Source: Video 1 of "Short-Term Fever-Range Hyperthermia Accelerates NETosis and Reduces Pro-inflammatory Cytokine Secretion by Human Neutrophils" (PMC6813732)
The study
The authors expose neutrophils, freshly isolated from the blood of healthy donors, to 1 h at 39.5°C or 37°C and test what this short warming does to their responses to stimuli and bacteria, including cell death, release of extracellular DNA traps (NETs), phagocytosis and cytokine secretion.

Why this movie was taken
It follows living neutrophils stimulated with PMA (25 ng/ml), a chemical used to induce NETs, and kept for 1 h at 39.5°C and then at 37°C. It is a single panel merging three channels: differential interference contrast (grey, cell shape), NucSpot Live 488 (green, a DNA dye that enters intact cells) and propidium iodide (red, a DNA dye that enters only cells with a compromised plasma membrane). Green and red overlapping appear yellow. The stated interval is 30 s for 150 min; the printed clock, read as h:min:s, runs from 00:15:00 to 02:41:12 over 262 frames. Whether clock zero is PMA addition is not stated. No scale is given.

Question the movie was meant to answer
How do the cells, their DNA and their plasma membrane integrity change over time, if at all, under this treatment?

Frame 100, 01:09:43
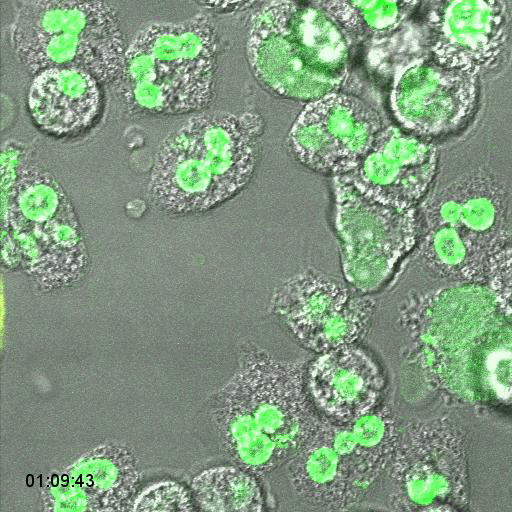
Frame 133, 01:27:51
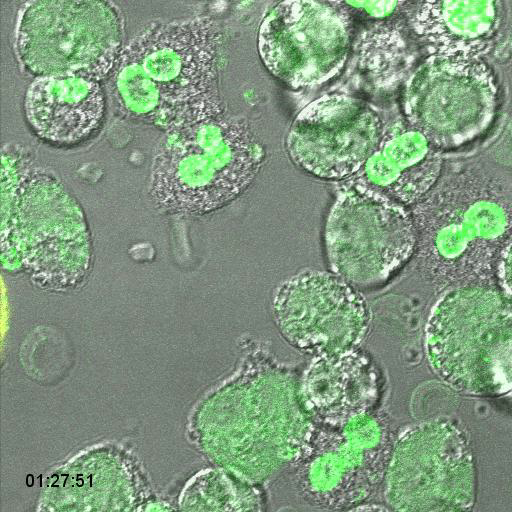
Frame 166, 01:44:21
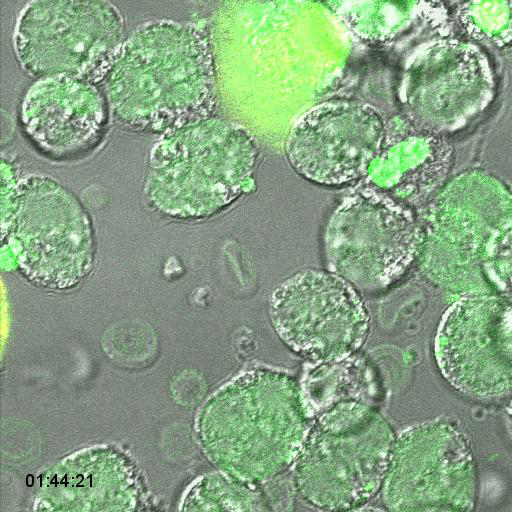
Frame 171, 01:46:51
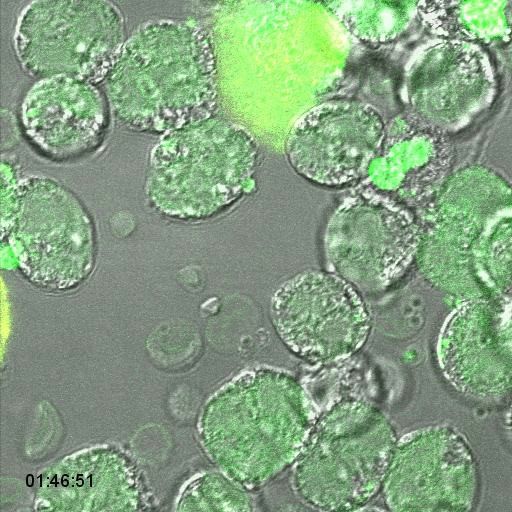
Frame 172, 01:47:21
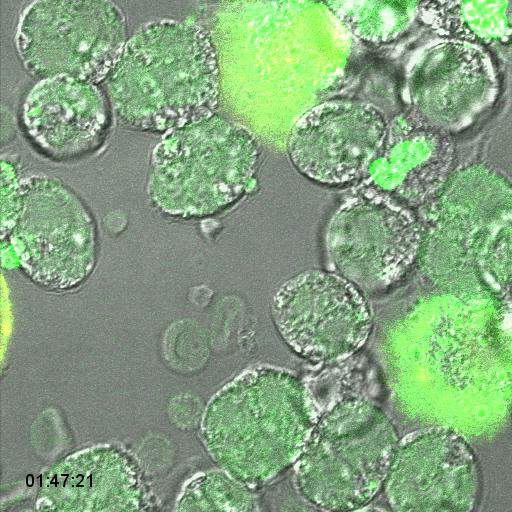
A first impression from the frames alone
Dispersed chromatin behaves as one coherent ball that outlives the plasma membrane. Frames: after the lobes merge (about 01:08), smooth chromatin and granular cytoplasm stay in separate parts of this cell for about an hour without mixing. When the rim fails (02:09:45-02:11:45), NucSpot floods a round body similar in size and place to the earlier smooth domain. Granules stay beside it, and it enlarges only slightly by 02:41:12 while propidium iodide rises modestly. Inference: chromatin dispersal may not mean the nuclear envelope is lost. A hugely swollen nucleus with a residual envelope or lamina could hold the DNA, as could a crosslinked chromatin gel or a remaining actin cortex. This weakens my notes' assumption that the envelope has failed in every dispersed cell, and it suggests that membrane rupture and DNA release can be uncoupled.

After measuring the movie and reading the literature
Leaky dying neutrophil keeps its DNA balled
In this movie one dying neutrophil became leaky to DNA dyes, yet its swollen DNA stayed for half an hour as a ball of almost unchanged size, while some neighbours burst and spilled their DNA within one frame.

What could not be tested comes first. The movie has no envelope, membrane or actin marker and one focal plane, so it cannot say what holds the DNA. The other movies are fixed bacterial-uptake reconstructions and cannot repeat it.

When PMA drives neutrophils into NETosis, nuclear lobes merge, chromatin swells, and the cell finally releases DNA. In the focal cell the swollen chromatin sits for over half an hour as a smooth domain about 36 px in radius beside granular cytoplasm. At frames 201-208 the cell's rim fades and NucSpot floods a round body in the same place. Green is clipped and overstates its growth; unclipped propidium gives 36.5-38.5 px for the next 20 minutes and about 40 px at the end. Granules stay outside. Texture is stable after failure, although only weakly conserved across it. The first reader's 'modest' propidium rise needs correcting: it is slow but ends high.

So the observation is confirmed, for 1 of 7 traced failing cells by measurement. Two others also take up propidium slowly and look contained by eye, but their outlines could not be measured. Three burst, reaching half-maximum propidium within a frame. The seventh takes up propidium just as fast without clearly spreading, under a neighbour's cloud. This last cell and the small number prevent any rule that slow leakage causes retention.

Permeability to dye and DNA release are therefore separable in time in the focal cell. That does not show that the plasma membrane is gone: 'outlives the permeability barrier' is the safe wording. Leftover membrane or cortex and a cohesive chromatin mass are about equally likely holders. An intact nuclear envelope is disfavoured by published work, in which lamin B1 tears as expansion starts and envelope proteins disintegrate, but torn remnants are possible.

The source paper describes this movie as canonical membrane disintegration and DNA release. Its Fig. S2 shows many round dual-stained bodies at 3 h 40 min without comment, and Fig. 1C shows swollen round nuclei in fixed cells. The general idea is already in print: Trapalyzer describes gradual permeabilisation before rupture and counts permeabilised, cloudy neutrophils as a class separate from NETs. What remains is one well-followed example of how long and how compactly such a cell can persist beside bursting neighbours. A z-stack time-lapse with lamin, membrane and large-tracer labels would decide what holds it.

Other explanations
Mutually exclusive holders or causes, probabilities summing to 100%.

1. Residual plasma membrane or cortex holds the DNA, 35%. For: slow PI; rim kept in the upper-left cell; ball's left edge near the old cell edge. Against: the focal rim fades, and unstained granules separate ball from cell edge on the right, so it is not the direct boundary there.

2. Self-cohering chromatin gel, 35%. For: stable texture after failure and exclusion of granules. Against: texture is only weakly conserved across failure (0.34), and chromatin in bursters spreads within one frame, so the gel would have to differ between cells or be at equilibrium.

3. Residual nuclear envelope or lamina, the first reader's suggestion, 15%. For: smooth outline, granules excluded, slow PI. Against, from literature only: lamin B1 is torn at expansion onset; lamin B receptor and nesprin-1 disintegrate over two hours, leaving remnants. No test in this movie.

4. Section through a wide, thin cloud, 10%. Against: sharp edge and dark surroundings in the plane where bursters look diffuse. Not excluded without z.

5. Display clipping, focus or acquisition gaps, 5%. Clipping inflates green size only; the red size and frame timing argue against. The late size step may be focus or displacement.

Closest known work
PMC10285529 (Trapalyzer 2023; opened), nearest: live double-dye imaging; states that permeability rises gradually before rupture releases DNA, and defines a class of permeabilised, cloudy neutrophils distinct from NETs with highly variable impermeable-dye signal. So DNA held in a leaky neutrophil is known. Left as new: following one such cell for about 30 min, with nearly fixed ball size and granules excluded, beside sudden bursters.
PMC6138659 (Neubert 2018; opened): PMA, swelling to the membrane, delay, rupture; lamin B1 tears at expansion onset. Rupture and release treated as one event.
PMC10418979 (opened): fixed cells; a minority (about 10-20%) release a low-pressure cloud when membranes are already destroyed.
PMC11384698 (opened): nesprin-1 and lamin B receptor break down before or during NET formation; remnants persist.
PMC8899566 (opened): envelope rupture required; late actin disassembly.
PMC7502743 (opened): ordered steps; not all cells complete NETosis. The main paper PMC7132277 was not available.
PMC5423591 (opened): passages returned did not address this.

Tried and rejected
First radial segmentation: wrongly centred with short profiles, discarded for a check. Green growth (about 25% in radius): largely inflated by clipping. Integrated green as a DNA measure: rejected because NucSpot signal jumps several-fold at failure. Automatic spot tracking: jumped between features. Radial footprints of the upper-left, small-left and J cells: failed, and failed to recover the visible bursts, so they count neither way. Focal step at 246-248: not counted as swelling. Bottom and bottom-right cells: left out, because their failure spans acquisition gaps or the frame edge. A slow-leak-equals-retention rule: dropped because of cell J and small numbers.

